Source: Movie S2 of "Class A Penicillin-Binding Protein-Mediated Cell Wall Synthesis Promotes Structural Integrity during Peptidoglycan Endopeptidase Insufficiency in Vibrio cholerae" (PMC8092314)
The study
Endopeptidases cut cross-links in the peptidoglycan cell wall. The authors deplete them in V. cholerae and ask what happens to wall synthesis by the Rod system (which works with the actin homolog MreB) and by class A penicillin-binding proteins.

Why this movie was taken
To look at MreB in living, depleted cells. The Δ6 endo strain lacks its other major D,D-endopeptidases and makes the remaining one, ShyA, only with IPTG. Here cells grew 3 h without IPTG and were placed on an agarose pad lacking IPTG. Green is MreB-msfGFP, a sandwich fusion at the native locus. Three panels, unlabelled: apparently phase contrast, green fluorescence and merge. Images every 2.5 s, 100-ms exposure; 40 frames. Scale bar length not stated.

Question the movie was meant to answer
How does MreB behave over time in cells depleted of ShyA?

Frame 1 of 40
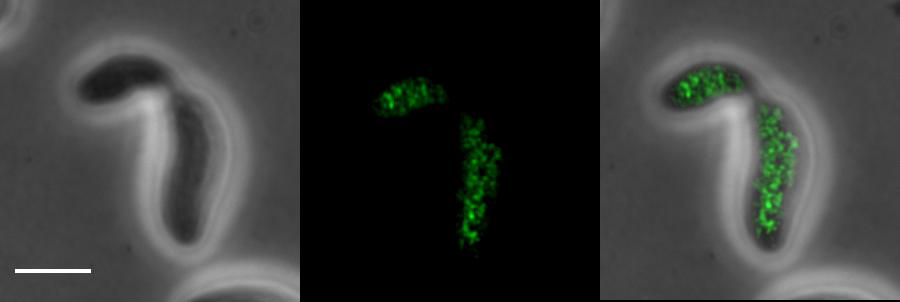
*Vibrio cholerae* keeps its curved-rod shape with a peptidoglycan wall of glycan strands cross-linked by short peptides. In other rod-shaped bacteria, MreB forms short, membrane-bound filaments that orient the Rod complex, in which RodA polymerises glycan and PBP2 cross-links it. Synthesis drives the complex around the cell's girth, so MreB movement serves as a readout of Rod activity. Endopeptidases such as ShyA cut cross-links so the wall can expand. Without cutting, Rod insertion might stall, or it might continue and build wall that cannot enlarge; MreB-msfGFP tests which, since stalled synthesis should leave filaments stationary.

After 3 h without IPTG, the ShyA already made is probably being diluted and turned over, though the frame cannot show how much remains. The two cells here, a short curved one and a longer one of about the same width, meet at a narrow junction and may be sisters late in division or recently separated. Both are phase-dark, so they have kept their cytoplasm and not lysed. MreB is still assembled into many patches and a few short bands along both cell bodies, sparser at the far tip of the long cell, as expected if MreB avoids the poles. Depletion has therefore not dispersed MreB, but whether these assemblies move requires later frames.

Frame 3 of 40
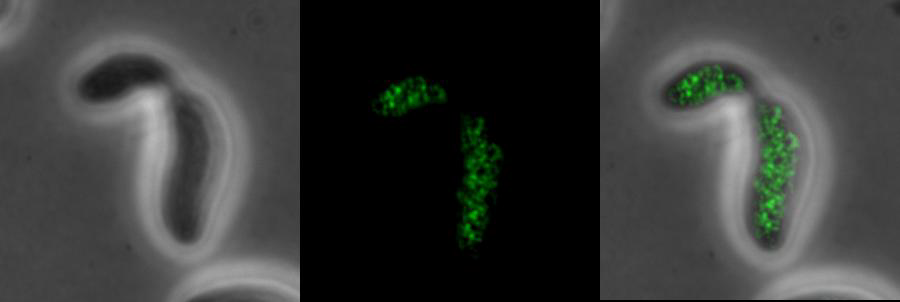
MreB stays assembled on the envelope of both cells over these 5 s, and its fine arrangement is partly redrawn. The overall distribution holds, with the far tip of the long cell still sparse, but neighbouring patches brighten, fade or join. The hooked band near that tip breaks into separate spots, and in the short cell the patches toward the junction now outline a small loop. The cell outlines do not move, so cell drift is unlikely to explain this.

The changes could come from filaments sliding around the girth, from subunits exchanging, or from filaments leaving and rebinding the membrane. Only the first would point to ongoing Rod synthesis. In *E. coli*, MreB moves at roughly tens of nanometres per second, so 5 s would carry a filament at most about one optical resolution width. Noise in a 100-ms exposure can also reshape crowded patches. The pattern is therefore not obviously frozen, but directed movement is not yet shown; that needs patches tracked across more frames.

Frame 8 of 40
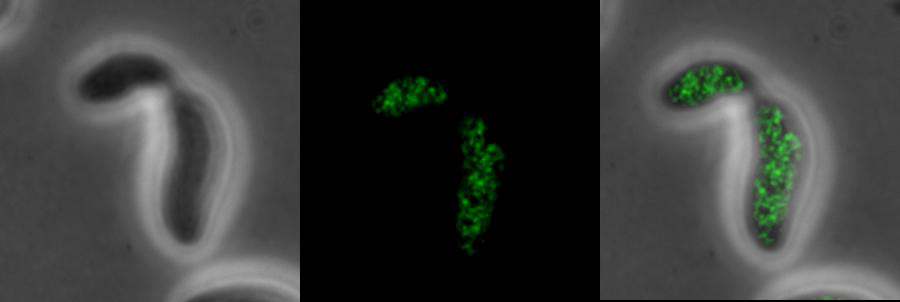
MreB keeps the same territories on both cells over these 12.5 s, while its patches shift within them by small, continuous steps. Successive exposures closely resemble each other and the first and last of the interval much less so, which means the array is drifting steadily away from its starting pattern and is not flickering at random. The small loop at the junction end of the short cell also stays recognisable.

The most stable feature of the long cell is a small MreB-rich lobe on its outer flank, near the junction. A patch beside this lobe creeps toward the inner flank, across the cell's long axis, by rather under a tenth of the cell's width. In *E. coli*, MreB travels around the girth at about 14 nm/s (PMC7719821), so a displacement this small is what sliding filaments should give over 12.5 s. One patch over so short a path could also be reshaped by filaments joining and leaving it. Neither outline visibly lengthens, although growth would be too small to see in this time.

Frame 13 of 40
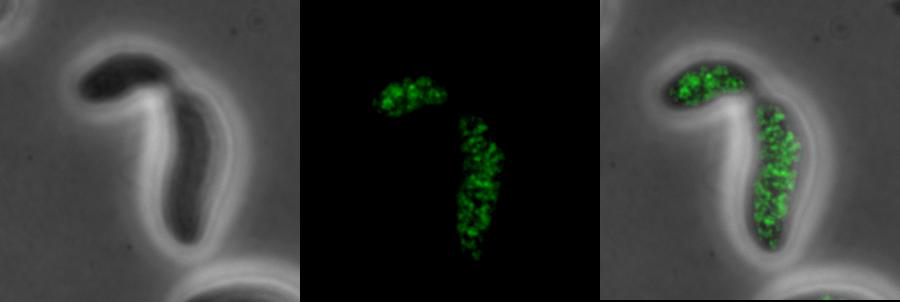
MreB patches now travel across the long cell in opposite directions, as expected for filaments sliding around the girth. Between the outer lobe and the cell's middle, a compact patch moves toward the outer flank by about a tenth of the cell's width. Another near the far tip also heads for the outer flank, while a patch beside the lobe continues toward the inner flank. Traffic in both directions argues against rolling of the cell or a focus change as the cause, since either would carry neighbouring patches the same way.

Two MreB-poor gaps in the far half stay recognisable for several exposures while the patches around them shift. A stationary array should not drift from its starting pattern, and random turnover of filaments should not favour the transverse direction. In other rods such movement depends on wall synthesis by RodA and PBP2 (PMC5854468), so Rod complexes are probably still inserting glycan despite depletion. No patch can be followed from one flank to the other, because the array is crowded, and neither outline visibly enlarges.

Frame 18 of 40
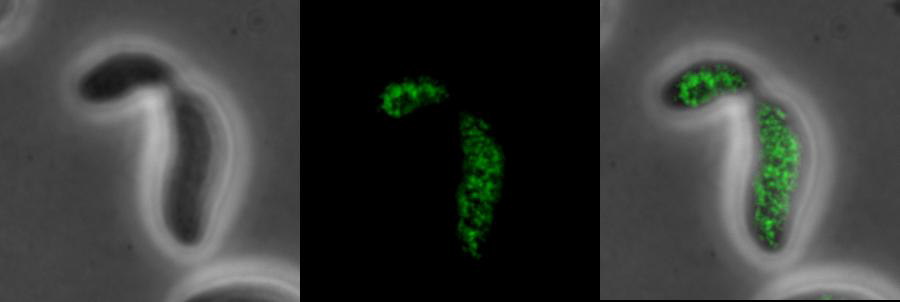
MreB keeps moving across the long cell while a clear gap is framed in the short one. The patch between the outer lobe and the middle of the long cell goes on toward the outer flank. Nearer the junction, two neighbouring patches move transversely in opposite directions. The indentation between the outer lobe and the array below it fills in, leaving MreB more evenly spread by the end; part of that may be focus, as more of this flank also comes into view.

In the short cell's free half, away from the junction, MreB borders a clear, MreB-poor centre on all sides, so within about 5 to 7 s the area reads as a ring. The ring then persists through the last exposures. Neither inward nor outward travel can be made out around it, so filaments may have slid out of the centre or left the membrane there.

Bidirectional transverse motion after 3 h of depletion favours continuing Rod activity. Neither cell measurably enlarges, though 12.5 s is too short to judge growth.

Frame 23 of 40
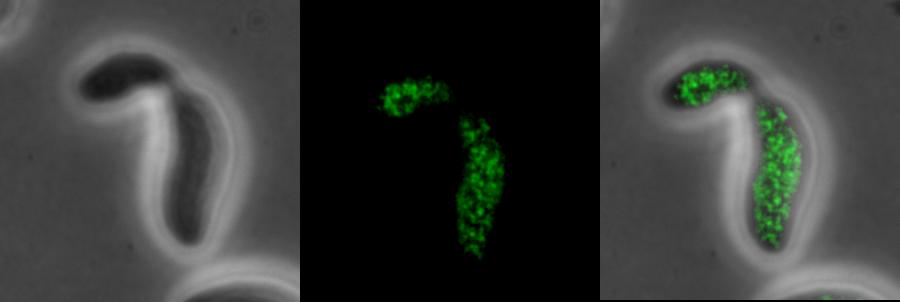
MreB patches continue to cross the long cell, in both directions. In its far half, one patch moves about 5 px-widths' worth of its own diameter, roughly a seventh of the cell's width, toward the outer flank in 12.5 s, while another nearer the middle moves toward the inner flank. Such steady transverse runs are hard to explain by assembly and disassembly at fixed sites and fit filaments pulled along by glycan insertion.

In the short cell, the MreB-poor centre of the ring stays open, then narrows over the last 5 s or so as signal spreads in from the free-tip side. That stretch of envelope was therefore not permanently closed to MreB, though the inward spread runs more along the cell than around it and could be local assembly.

At the junction end of the long cell, MreB thins just beyond the small cluster, setting it apart from the main array. A compact spot in the far half holds its place for three exposures, so not every assembly need be moving. Neither cell visibly enlarges.

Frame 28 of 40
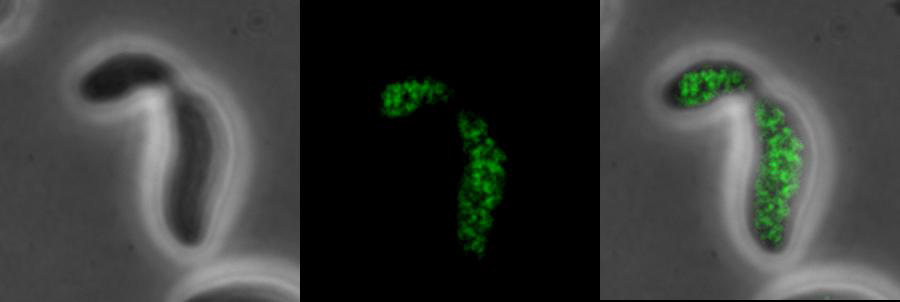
MreB continues to redistribute, with transverse movement less conspicuous than before but still present: a patch in the far half of the long cell and a band near its middle creep toward the outer flank. At the junction end, the small cluster opens into a loop around an MreB-poor centre, clearest about 5 to 7 s in. The loop then closes, and signal again bridges the cluster to the main array. The separation noted at frame 23 was therefore temporary, not a lasting boundary.

In the short cell, signal covers the free-tip side of the former ring while an MreB-poor pocket remains on its junction side, so the gap has shrunk without closing. The covered part carries short bars roughly across the cell's long axis, recognisable over the last few exposures. That orientation is what circumferentially aligned filaments would give, although closely spaced patches could merge into similar bars.

The remodelling remains compatible with continuing Rod activity with little ShyA. The long cell's patches look softer late on, possibly from slight defocus. Neither outline measurably enlarges.

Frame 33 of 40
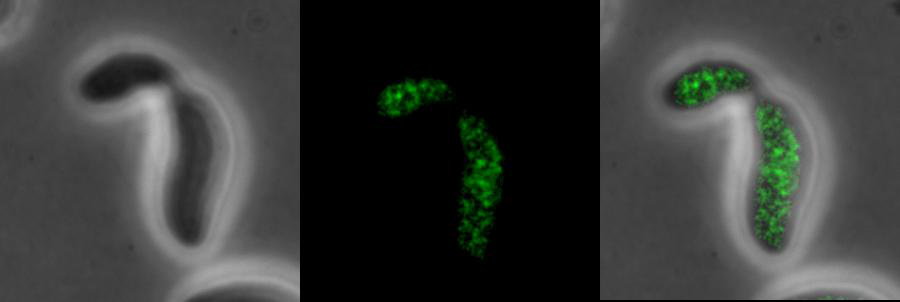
MreB again moves both ways across the long cell. Near the middle and close to the far tip, patches travel toward the outer flank by about a tenth of the cell's width, while others between them move toward the inner flank. The opposite directions again argue against cell rolling, and continued runs at this stage mean the machinery that drives MreB has not stalled during the movie.

In the short cell, the transverse bars in the free half persist for about 5 s, then give way over the next two or three exposures to a compact bright focus among weaker patches, which stays in roughly the same place to the end. The bars were therefore transient assemblies, not fixed tracks. Filaments converging as they slide, or brief overlap of filaments, could make such a focus, and so could local assembly.

MreB remains densest along the middle and outer flank of the long cell, and becomes patchier toward the far tip in the last two exposures. The signal also looks grainier there, so single speckles deserve less weight. Neither cell measurably enlarges or lyses.

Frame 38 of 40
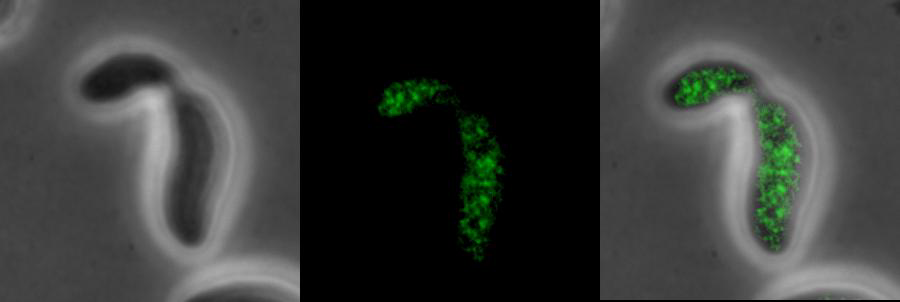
MreB goes on moving across the long cell, where a bright patch near the middle creeps toward the outer flank and one nearer the far tip toward the inner flank. The long cell also clears a stretch between its junction-end cluster and the main array; this MreB-poor gap deepens from about 5 s in and lasts through the final exposures. It lies slightly farther from the junction than the gap seen earlier, so neighbouring stretches are emptied at different times, as moving patches would do. The patch near the middle broadens into a thin transverse bar only in the last exposure, which may be chance alignment. In the short cell, the compact focus in the free half disperses into several patches over about 7 s.

Faint MreB signal now extends through the junction, from one cell body to the other, over several consecutive exposures, while the agar beside the cells stays dark. The cells may therefore still share an unsevered neck or touching poles that carry some MreB, brought into view partly by focus.

After some 90 s, MreB is still travelling transversely, favouring continued Rod synthesis. Neither cell measurably enlarges.

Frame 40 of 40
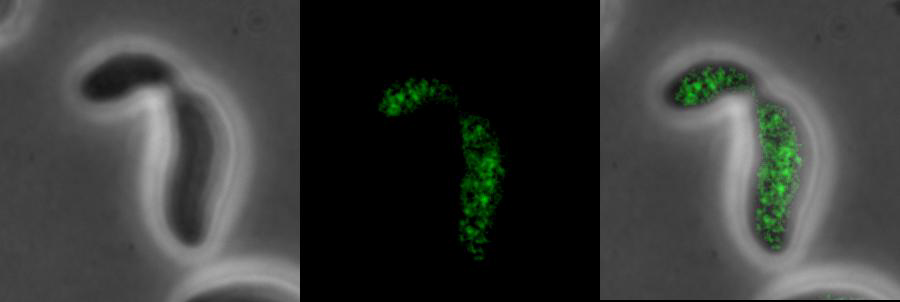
MreB ends the movie still assembled along both cells, with some patches holding position while others change. In the long cell, a compact patch near the middle stays put through all three exposures, while the transverse bar beside it weakens and breaks up. In the short cell, two neighbouring patches in the free half also barely move. Five seconds is too short to call these patches immobile. The faint signal through the junction is still there, varying in strength, so a weak MreB-containing connection remains plausible.

Over nearly 100 s, many patches in the long cell moved across its long axis, some toward each flank. The clearest covered about a quarter of the cell's width in 30 s. Such motion is the usual sign of Rod complexes inserting glycan, so synthesis probably continued after ShyA depletion. Both cells kept their length to within about 1%, whereas a cell doubling every 30 min would have gained nearly 4%. Synthesis and expansion may therefore have come apart, although the movie measures neither wall made nor ShyA left. A Rod-inhibited control would show whether the motion depends on synthesis.

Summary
*Vibrio cholerae* keeps its rod shape with a cross-linked peptidoglycan wall. Work in other rods shows that wall synthesis by the Rod complex drives MreB filaments around the cell and that the motion stops when synthesis is blocked (PMC5854468), while endopeptidases cut cross-links so the wall can expand. After 3 h without IPTG, ShyA is probably scarce, yet MreB stays assembled along both cells for the full 97.5 s.

The pattern changes gradually from the start. In the long cell, patches move across the long axis, some toward the outer flank and some toward the inner flank; the clearest goes about a quarter of the cell's width between 15 and 45 s. Similar runs recur to the end. Transverse motion is less clear in the short cell, where a ring around an MreB-poor centre forms by about 40 s, shrinks from about 50 s, and transverse bars become a compact focus by 80 s, which then disperses. Gaps open in neighbouring stretches of the long cell near the junction at about 50–55 s and 85–97 s. From about 85 s, faint MreB signal spans the junction. Neither cell lyses or lengthens by more than about 1%.

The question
Largely answered for the long cell: MreB remains assembled and keeps moving, in both directions, across the cell. Displacement grew faster across the cell than along it, which random turnover of filaments would not produce, and the opposing directions argue against rolling or drift. If the unlabelled scale bar is 5 µm, the clearest patch moved at about 20 nm/s; *E. coli* MreB moves at about 11 to 20 nm/s depending on temperature (PMC7719821). Rod synthesis therefore probably continues with little ShyA. Later work citing this study reports that synthesis without endopeptidase activity thickens the wall or leads to lysis (PMC8820737), so continued motion without visible expansion would make sense. No patch is followed around the whole girth, because only one face is in view and patches are crowded. The movie does not measure ShyA or wall made, shows two cells without a Rod-inhibited control, and the depleted condition rests on an uncertain caption match. The ShyA-expressing movie is averaged over time, so rates cannot be compared directly.

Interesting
1. MreB keeps travelling while the cells hardly lengthen. A cell doubling every 30 min would have gained nearly 4%. Synthesis may be uncoupled from expansion, perhaps thickening the wall. I am fairly confident of the motion, less of the uncoupling. Labelling new wall with fluorescent D-amino acids while measuring length over tens of minutes would test it.

2. The junction carries no bright MreB band, but faint signal spans it late in the movie while the surroundings stay dark. The two cells may be joined by an unsevered neck, with separation delayed because endopeptidase is scarce. Confidence is low to moderate, since a focus change could reveal signal that was always there. Bleaching one cell's cytoplasmic marker would show whether the cells still share cytoplasm.

3. The two cells have about the same width, but the long one is nearly twice as long and paler in phase. If they are sisters, division was unequal, and they may differ in thickness or cytoplasmic density. Confidence is low because their origin was not seen. Lineage movies and quantitative phase imaging, with and without IPTG, could test this.

